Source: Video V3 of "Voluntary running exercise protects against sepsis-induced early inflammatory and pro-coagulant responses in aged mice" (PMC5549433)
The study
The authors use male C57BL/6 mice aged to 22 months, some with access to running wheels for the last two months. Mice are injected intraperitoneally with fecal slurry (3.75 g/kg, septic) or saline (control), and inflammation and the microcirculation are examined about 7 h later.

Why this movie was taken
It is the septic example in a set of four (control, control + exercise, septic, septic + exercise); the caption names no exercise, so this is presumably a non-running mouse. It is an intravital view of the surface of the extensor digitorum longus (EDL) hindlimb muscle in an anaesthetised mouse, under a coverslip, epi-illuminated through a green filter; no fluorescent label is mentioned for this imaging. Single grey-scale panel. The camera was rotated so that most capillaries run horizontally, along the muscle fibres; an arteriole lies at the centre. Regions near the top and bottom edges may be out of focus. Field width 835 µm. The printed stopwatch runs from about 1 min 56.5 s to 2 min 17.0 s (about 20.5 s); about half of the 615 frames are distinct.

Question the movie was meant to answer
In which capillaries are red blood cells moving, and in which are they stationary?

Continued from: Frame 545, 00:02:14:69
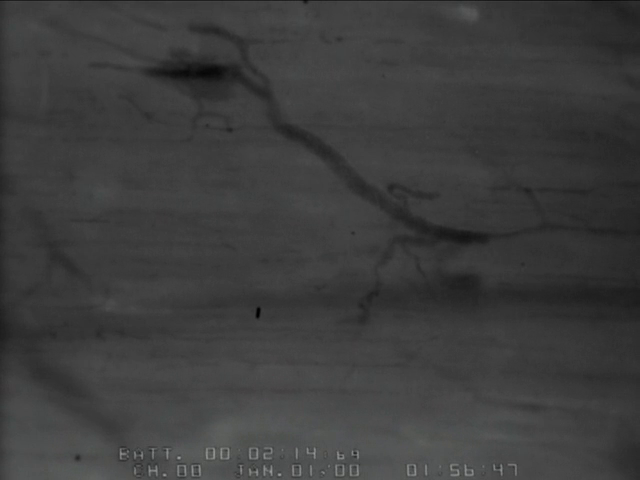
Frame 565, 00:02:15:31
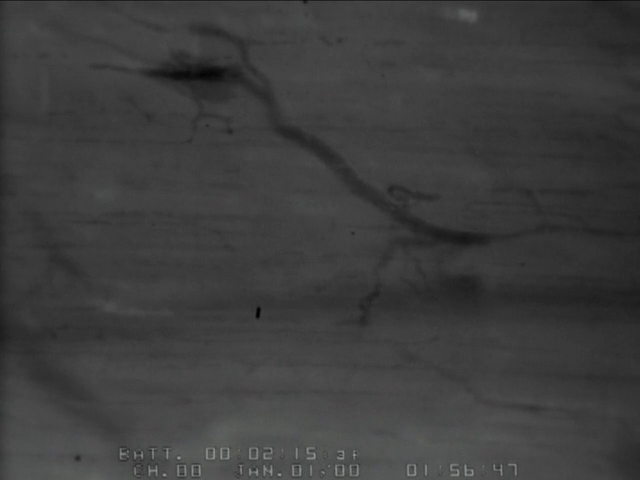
The capillaries beside the arteriole hold more red cells than the last view suggested. Several faint, broken lines along the fibres emerge together, and the looped branch's capillary can be traced faintly further away from the loop. The oblique vessel below the tortuous branch, about 130 µm long, also returns along the same course it showed about 3 s ago, while the cross-connection, the twig and the arteriole's edges blur.

Most of this happens within about 0.3 s. Filling the oblique vessel would require cells at roughly 400 µm/s, some twenty times the 17-20 µm/s at which blood drifts through the arteriole, and no front crosses it. The muscle also moves down about 2 µm, so a small shift in depth is likelier than recruitment. The vessel's repeated return suggests that its red-cell content persists while it is invisible, which makes intermittent perfusion less likely.

None of the newly visible capillaries shows a travelling cell or gap, though 0.6 s is short. The tortuous branch keeps its beads and faint foot, without separating stalled cells from a packed, moving column. The arteriole shows no calibre change beyond blur.

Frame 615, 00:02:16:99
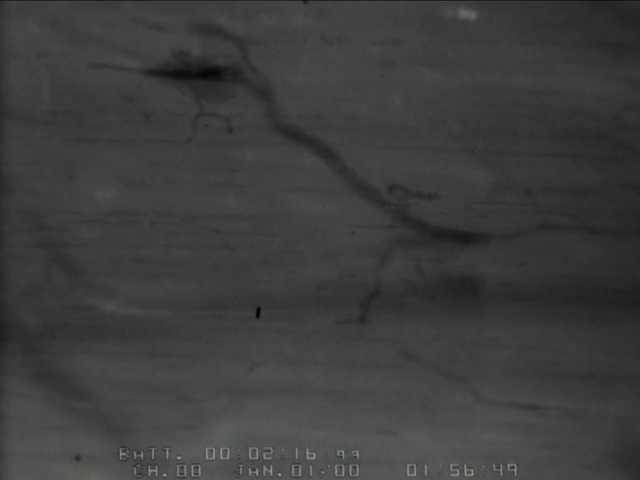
The arteriole is still creeping blood toward the dense patch at about 17-20 µm/s, some 30 µm over these 1.7 s, and outward along the distal extension at about 30 µm/s, with no calibre change beyond blur. Cells enter the first stretch of the tortuous branch at about 8 µm/s. That branch now looks more clearly like a terminal arteriolar branch joining an exchange vessel: its foot can be followed for about 45 µm along the fibres, and its lower limb looks more continuous than beaded. This weakens my case for separate stalled clusters, yet no cell can be seen moving in the lower limb or foot. The lower oblique vessel sharpens as the twig blurs, so a depth change is likelier than filling.

The looped branch's crosspiece is now a continuous line to its end spot, so that spot probably belongs to the vessel, as lodged red cells or a turn into depth.

No fibre-aligned capillary in view shows moving red cells, and the looped branch's capillary keeps its pattern to within about 3 µm of the start. Widespread capillary stasis with very slow arteriolar supply is the best reading, though packed or blurred capillaries could hide slow flow. The diffuse patch does not spread.

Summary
In resting muscle, arterioles deliver red cells through terminal branches into capillaries along the fibres, where oxygen unloads. Haemoglobin absorption makes red-cell-filled vessels dark; plasma-only capillaries are nearly invisible. From 1:56.49 to 2:16.99, the roughly 20 µm arteriole kept its calibre and carried blood, but only at about 10-20 µm/s. Mouse cremaster arterioles normally carry blood at millimetres per second [PMC4059650]. The column moved from the distal bend toward the dense patch, and in the opposite direction, at about 20-35 µm/s, along the fine distal extension into the cross-connection. Blood therefore probably enters near the tapering end from below the surface. It also crept into the first 80 µm of the tortuous branch at about 7-11 µm/s; nothing could be seen moving beyond its first bead.

No fibre-aligned capillary showed travelling cells. Vessels appeared and faded in opposite groups, for example between 1:56.49 and 1:59.03, and again by 2:12.29, along unchanged courses, which fits changing depth rather than recruitment. The foot of the tortuous branch, clear at 2:16.99, was already present at 1:56.49, so it did not fill late. The dark patches did not spread.

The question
Red cells move in the arteriole, the limb that joins the dense patch, the distal extension with its cross-connection, and the start of the tortuous branch. In the fibre-aligned capillaries I found none moving: no cell or gap travelled, and the looped branch's capillary kept its broken pattern to within about 3 µm over roughly 19 s. The same test shows many flowing capillaries in the control mouse (typically about 50 µm/s) and in the septic, exercised mouse (about 10-30 µm/s), so it can detect such flow. The visible capillaries here are therefore most likely nearly all stopped. Blurred, plasma-filled or evenly packed capillaries could still hide flow, so I give no percentage. Beads and the looped branch's end spot may be lodged cells or bends; the loop's inner spot does not follow the tissue and is probably debris.

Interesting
First, stopped capillaries coexist with slow arteriolar inflow. In septic mouse EDL 6-7 h after fecal peritonitis, stopped capillaries carry P-selectin-dependent platelet adhesion and fibrin [PMC9012880], so plugging may hold the blood back; low driving pressure or pressure from the coverslip could also slow everything. Labelled platelets and fibrin, with arterial pressure recorded, would separate these.

Second, blood streams into the dense patch beside the arteriole's upper end, and the patch does not spread in 20 s. I now favour a vessel diving into the muscle over an older haemorrhage. Likewise, the diffuse patch and its curved link could be the source of the two diverging streams; that is a guess. Intravascular dextran with optical sectioning would show both routes.

Third, the arteriole shows no vasomotion, although its drift varies between about 10 and 20 µm/s. Changes upstream or in outflow resistance could do this without local tone changing. Recordings of several minutes with diameter and velocity tracking, plus acetylcholine and a direct smooth-muscle dilator, in septic and control mice would test arteriolar reactivity.

